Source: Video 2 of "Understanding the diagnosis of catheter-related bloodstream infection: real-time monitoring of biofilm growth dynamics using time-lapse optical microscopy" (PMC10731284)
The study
The authors grow biofilms of five reference strains that often cause catheter infections (one yeast, four bacteria) on small poly-L-lysine-treated silicon disks and film them live at 37°C for up to 17 h, starting after 1 h of shaking with the cells. They compare biofilm thickness and cell behaviour between species.

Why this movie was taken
It shows one of these biofilms at high magnification. The file has no descriptive caption; from file order and the round cells it is probably Staphylococcus aureus ATCC29213, but S. epidermidis or E. faecalis cannot be excluded. Transmitted light, 63x glycerol objective, no fluorescent marker, single panel. Bacteria were recorded at 1 frame per minute; whether all frames are kept here is not stated, and no clock is printed. The red arrow was added by the authors to mark a place of interest. Scale bar 15 µm.

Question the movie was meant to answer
What do the cells on and near the disk surface do over time, singly or in groups?

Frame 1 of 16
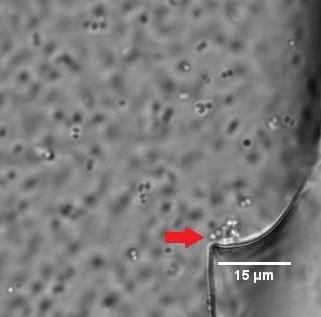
The system is a young biofilm of round bacteria, probably Staphylococcus aureus, in liquid beside a solid edge that is most likely part of the silicon disk. Staphylococci have no flagella, so free cells travel by Brownian motion, settling and currents. Poly-L-lysine is positively charged and should hold their negatively charged walls. In staphylococci generally, surface proteins, sticky polysaccharide and extracellular DNA then bind cells to the surface and to each other. Daughters that divide in successive planes and stay joined build clumps, and cells or clumps can later detach and seed new sites, which is how a colonised catheter feeds a bloodstream infection. The movie asks whether cells here act singly or as groups.

At this moment most of the population is dispersed. Cocci about 1 µm across lie as singles, pairs and groups of three or four; the pairs are probably daughters not yet separated, and many more cells blur out because they lie at other depths. The exception is the arrowed aggregate, roughly ten or more cells packed into about 6 µm against the edge, next to its corner. It may have grown there or arrived as a clump, and one frame cannot show whether it is firmly attached. The lack of long chains fits a staphylococcus but does not exclude Enterococcus.

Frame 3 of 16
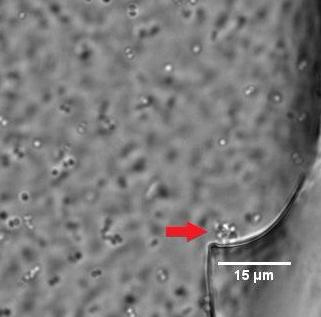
The aggregate stays at the disk corner while the population around it is completely exchanged, so the two groups are moving under different constraints. No single, pair or small group in the liquid can be followed from one frame to the next. That suits unattached cocci: a free 1 µm cell should diffuse roughly 10 µm in a minute, if frames are a minute apart, and currents would add to this.

The arrowed clump shifts by only a micron or two, less than expected for a free body of its size, so it is probably held at the edge. The hold looks loose, because the clump changes from an elongated group trailing toward the corner to a rounder one about 4–5 µm across. It probably pivots on a few contacts, or its cells rearrange within a soft matrix; refocusing or loss of a peripheral cell could contribute. Growth is not evident, and a pair lying nearby has not visibly joined it.

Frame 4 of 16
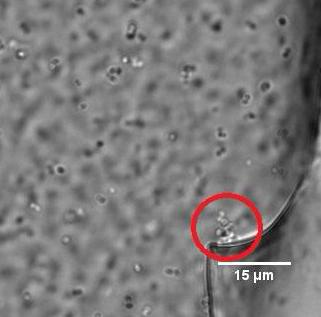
The arrowed aggregate, now circled by the authors, stays at the disk edge but opens from a compact ball into a loose column. Its lowest cells lie against the edge, and the others extend about 6 µm into the liquid, ending in one or two small cells at the tip. This strengthens the idea of a few basal contacts with flexible links between cells, probably matrix or incompletely separated walls, that let Brownian forces or flow swing and stretch the free end. The clump could also have rotated to show a longer side.

Growth is a poor explanation if frames are a minute apart, since staphylococci typically need 20–30 minutes to double. Capture of passing cells remains possible: the neighbouring pair is no longer distinct, but a blurred body beside the clump could be that pair out of focus, so joining is not shown. The surrounding singles and small groups have again been replaced, as expected for unattached cells.

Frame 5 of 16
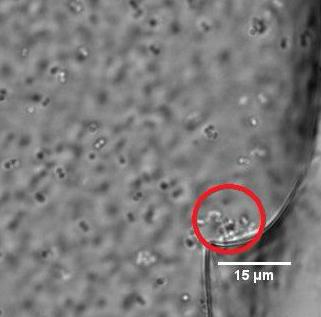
The edge population becomes larger and broader, and capture of passing cells now looks more likely than rearrangement alone. The narrow column is gone. Its dense core still sits at about the same place on the disk edge, but cells now spread over roughly 10–12 µm along and above it. Small bright cells line the edge toward the curve, a separate pair lies just off it, and a blurred, curved group sits on the corner side.

Doubling could not add this many cells in a minute or so, though the true interval is uncertain. Cocci and small clumps probably drifted in and lodged against the edge or against cells already there, through wall adhesins or matrix. The liquid does contain clumps of about five or more cells that could be delivered whole. Still, no arrival is caught, the newcomers may be only passing, and a slight focus change at the edge could reveal cells already present. Away from the edge, cells are again replaced between frames.

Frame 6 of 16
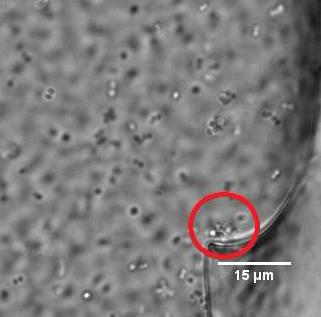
The edge population shrinks back to a compact aggregate, so most of the extra cells in the last frame were probably passing or only weakly held. The row of small cells along the edge and the curved group on the corner side are no longer visible, leaving a cluster about 6 µm wide, centred 1–2 µm nearer the corner, with one separate, blurred cell beside it. My earlier preference for lasting capture therefore looks too strong.

Contact with the edge evidently does not guarantee retention: a coccus probably needs enough adhesin or matrix bonds to resist Brownian motion and flow, and cells in a cluster can share such bonds. Departure was not caught, though, and the disk edge also looks slightly different, so some cells may have moved out of focus rather than left. The persistent cluster may itself have exchanged members. Out in the liquid, singles, pairs and multi-cell clumps are again replaced, so being grouped does not by itself hold cells in place.

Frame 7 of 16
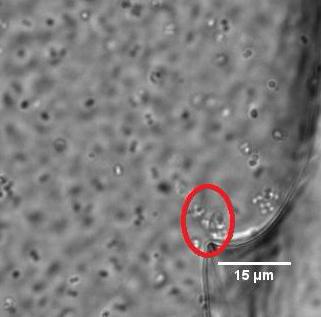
The aggregate at the disk corner loosens again, and its cells reach into the liquid as a broken, slanting trail about 7–8 µm long. Small subgroups are separated by gaps, with the innermost still at the edge and the outermost lying past the corner; another bright cell or pair sits by the corner itself. This return from compact to extended fits a clump held by a few basal contacts and flexible links, probably pulled out by flow or Brownian motion. The gaps could also mean that subgroups are coming loose, or that unrelated cells are passing, so detachment is not shown.

Farther along the curved edge, a loose cluster of roughly eight to ten cells now occupies a place where none was visible before. Division could not build it in a minute or so, so it probably drifted in as a group or came into focus. It might be part of the original aggregate, but no transfer is seen. Whether it is attached depends on whether it stays.

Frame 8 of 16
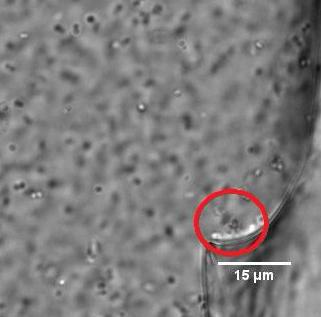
The edge population has again lost much of its visible mass, but its foot appears to stay: two cell-sized bright bodies about 1 µm apart sit on the edge 2–3 µm from the corner, where the innermost cells of the trail touched it one frame ago. They are probably basal cocci that remain bound while the outer cells come away. The edge itself scatters light, so an optical origin is possible.

The loose cluster farther along the curved edge is gone, so it was probably passing or barely attached, and the rest of the slanting trail and the bright cell or pair outside the corner are gone too. Off the edge there remains a small, dim group of perhaps three to five cells, about 3 µm out and a few micrometres farther from the corner than the earlier core.

The dimness of this group suggests that cells tilted or drifted out of focus, so true loss is not shown. The flexible-tether idea is now weaker for most of the clump: contact between its cells may have given way before contact with the disk, or different clumps may linger here in turn, and the original aggregate cannot be traced with confidence.

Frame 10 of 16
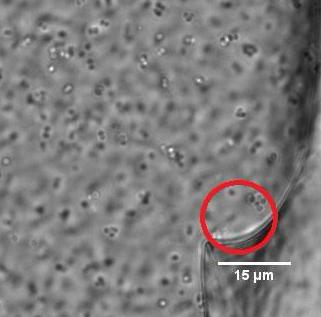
The circled cells now behave more like a small cohesive group drifting beside the disk than a clump held to it. A cluster of about five or six cocci lies roughly 7 µm from the dim group in the last note, having shifted along the curved edge away from the corner in two steps of about 3–4 µm. Its cells keep a similar arrangement over the second step, so they are probably bound by matrix or unseparated walls. If frames are a minute apart, free Brownian motion could carry a clump this size that far, and slow flow may add to it. Identity with the dim group is not certain.

At the corner, by contrast, the two neighbouring bright bodies keep their places on the edge, within a few tenths of a micrometre, while most other spots along the edge have gone. That is what firmly bound cocci would do, and it makes an edge that holds a few cells and lets others drift past likelier than one loose tether. If both sets came from the first aggregate, it has come apart between its foot and its outer cells, but the separation itself was not caught.

The liquid shows more sharply resolved pairs and clumps, but settling or refocusing could explain this without growth.

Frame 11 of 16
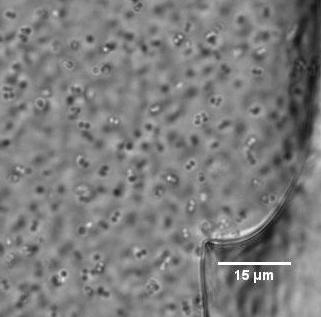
The cohesive group near the curved edge is no longer intact in view, while more cells gather at the corner around the two that have stayed there. Where five or six cocci lay together, only two separate, ring-like cells remain, about 2–3 µm farther along. They could be remnants of a group that broke up, but the whole group may have drifted off or out of focus and been replaced.

At the corner, small bright spots now line roughly 7 µm of edge, with a few blurred cells just above them. The two nearest the corner occupy the same places as before, so they are probably attached; the rest are new, and an earlier row vanished within one frame, so their hold is unproven.

The liquid now holds about twice as many resolved cells as in the opening frames, with more pairs and compact groups of four to six. Settling or a focal shift may contribute, and division would fit only if more time has passed than a minute per frame. The compact groups without long chains suit a staphylococcus dividing in successive planes, though they do not prove it.

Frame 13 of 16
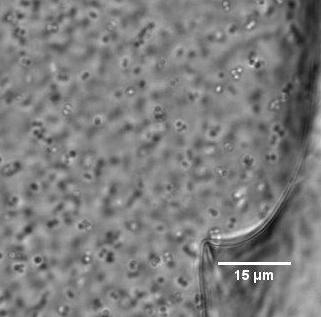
The two cells held at the disk corner have become a small square of four, while most of the edge population turns over. The row lining about 7 µm of edge is gone, but the two bodies nearest the corner stay in place, and two more now lie directly above them, away from the edge, in the same arrangement in both frames. This persistence makes real adhesion more plausible than my passing-cell reading allowed. The square could come from division: in S. aureus each division plane lies perpendicular to the one before (PMC7427965), which would turn a pair into such a tetrad. Capture of a passing pair, or a focus change revealing cells already there, would look the same.

A second small group stays on the straight edge beyond the corner. It has moved with the disk since the first frame but now stands farther off the edge, so it is more likely attached cells than a surface mark.

The two ring-like cells near the curve are gone, and a blurred group of about three or four cells lies several micrometres off the edge, probably newly drifted in. The liquid still exchanges completely. One elongated row there, about 5 µm long, could be a short chain, which weakens the case against Enterococcus, although a clump seen edge-on could look similar.

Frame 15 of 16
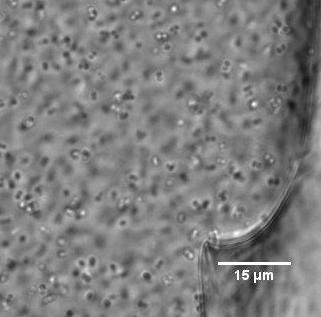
The disk corner again gains a crowd of cells and loses it, while the small square group beneath stays, so brief contact is much commoner than lasting attachment here. Roughly six to eight cells gather over about 6 µm just above the corner, around and above the four held cells. One frame later the crowd is gone and at least three of the four remain in the same places, the other being hard to resolve as the edge blurs, with one or two blurred cells just beyond the corner. The held cells probably have many bonds: in other work staphylococci stay put on glass because their many weak tethers rarely let go together, and adhesion strengthens within minutes (PMC5491521). The visitors drifted off or out of focus before bonding. Exchange of members still cannot be excluded.

The group on the straight edge also holds its place and shows two or more cell-sized bodies, as attached cells would.

The liquid population is replaced again. It includes a loose cluster of about eight cells, but no row as long as the earlier one, so the chain evidence for Enterococcus gains no support. The disk gains no lasting cells in these two frames.

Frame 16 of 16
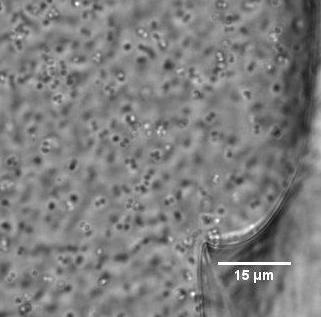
The small square group at the disk corner is still there in the last frame, now clearly four cells spaced about 1.2 µm apart, so it is the best candidate for real attachment. A few others gather around it, two small bodies 3–4 µm above and a loose patch just beyond the corner, but visitors like these have usually gone by the next frame. The group on the straight edge also persists.

In the liquid everything is replaced again, and resolved cells are about three times as numerous as at the start. Two blurred rows, each roughly 10–12 µm long, appear where none was visible before, along with a sharper zigzag row of about six cells. They could be chains, or cocci strung along matrix or aligned by chance. Enterococcus remains possible but is the weaker reading: it characteristically grows as ovoid cells in pairs and short chains (PMC12208459), and another movie of this study shows such cells end to end, whereas the cells here are round and mostly in compact clumps, including a loose crowd of ten or more.

Overall, cells here move as singles, pairs and groups. Most contact with the disk is brief, but two small groups are retained, and the corner one went from two visible cells to four; a thickening biofilm is not shown.

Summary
Non-motile cocci, probably staphylococci, move by Brownian motion, settling and currents. In staphylococci generally, wall adhesins and matrix hold cells to surfaces and each other, and unseparated daughters form clumps. Times are frame numbers; one frame per minute is possible but unconfirmed.

In frame 1 an aggregate of about ten or more cells sits at the disk corner, among mostly single, paired and small grouped cocci. It stays near the edge through frame 4 while changing shape. The edge population broadens in frame 5, shrinks in frame 6, spreads in frame 7 and, off the edge, is a dim remnant by frame 8. A cohesive group of five or six cells shifts along the edge by frame 10 and is no longer intact in frame 11. Two cells stay on the edge by the corner from frame 7 onward. They are joined by two more by frame 12, and this square of four lasts to frame 16 while other cells come and go. A second small group sits on the straight edge throughout and becomes more prominent. Resolved cells in the liquid change little through frame 8, reach about twice the opening number by frame 11 and three times by frame 16. Growth probably contributes; a threefold rise in fifteen minutes would be too fast for division, so the interval may exceed a minute and my minute-based arguments against division are weaker.

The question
Cells act both singly and in groups. In the liquid, singles, pairs and clumps are replaced between frames throughout. Beside the disk, groups gather, change shape and disappear (frames 1, 5, 8, 11 and 14), so being in a group does not guarantee attachment. Two small groups on the disk edge are exceptions and hold their places for ten frames or more.

The movie answers the question partly. Grouping, turnover and small-scale retention are clear, but arrival, detachment and division are not caught, and members of the held groups could exchange between frames. The view is mostly liquid beside an edge, biofilm thickening is not seen, and the species remains uncertain.

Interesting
1. The liquid population becomes denser and more clustered after frame 8. This could mean growth of unattached cells, with daughters staying joined, or release from biofilm elsewhere. I am fairly confident of the crowding but not its cause, since settling or refocusing could contribute. Counting cells through timed z-stacks, with and without a division inhibitor, would help.

2. The corner keeps two cells where the early aggregate had touched the edge, and these become a square of four by frame 12. The pair may be the aggregate's basal cells, left when the outer cells drifted off, and the square may be their division in a perpendicular plane, as S. aureus divides (PMC7427965). Confidence is moderate for retention and low for division, since capture or a focus change could add two cells. Faster imaging with a dye for new cell wall would decide, and disks without poly-L-lysine would test what holds them.

3. Rows appear in frames 13 and 16, the latter including blurred rows of 10–12 µm, beside compact clumps. They could be Enterococcus chains, or staphylococci strung on matrix or aligned by chance. The round cells and compact clumps favour a staphylococcus, because another movie of this study shows ovoid cells in end-to-end chains, as expected of E. faecalis. Confidence is moderate. Strain records, a cell-wall stain and DNase or matrix-degrading enzymes would test this.

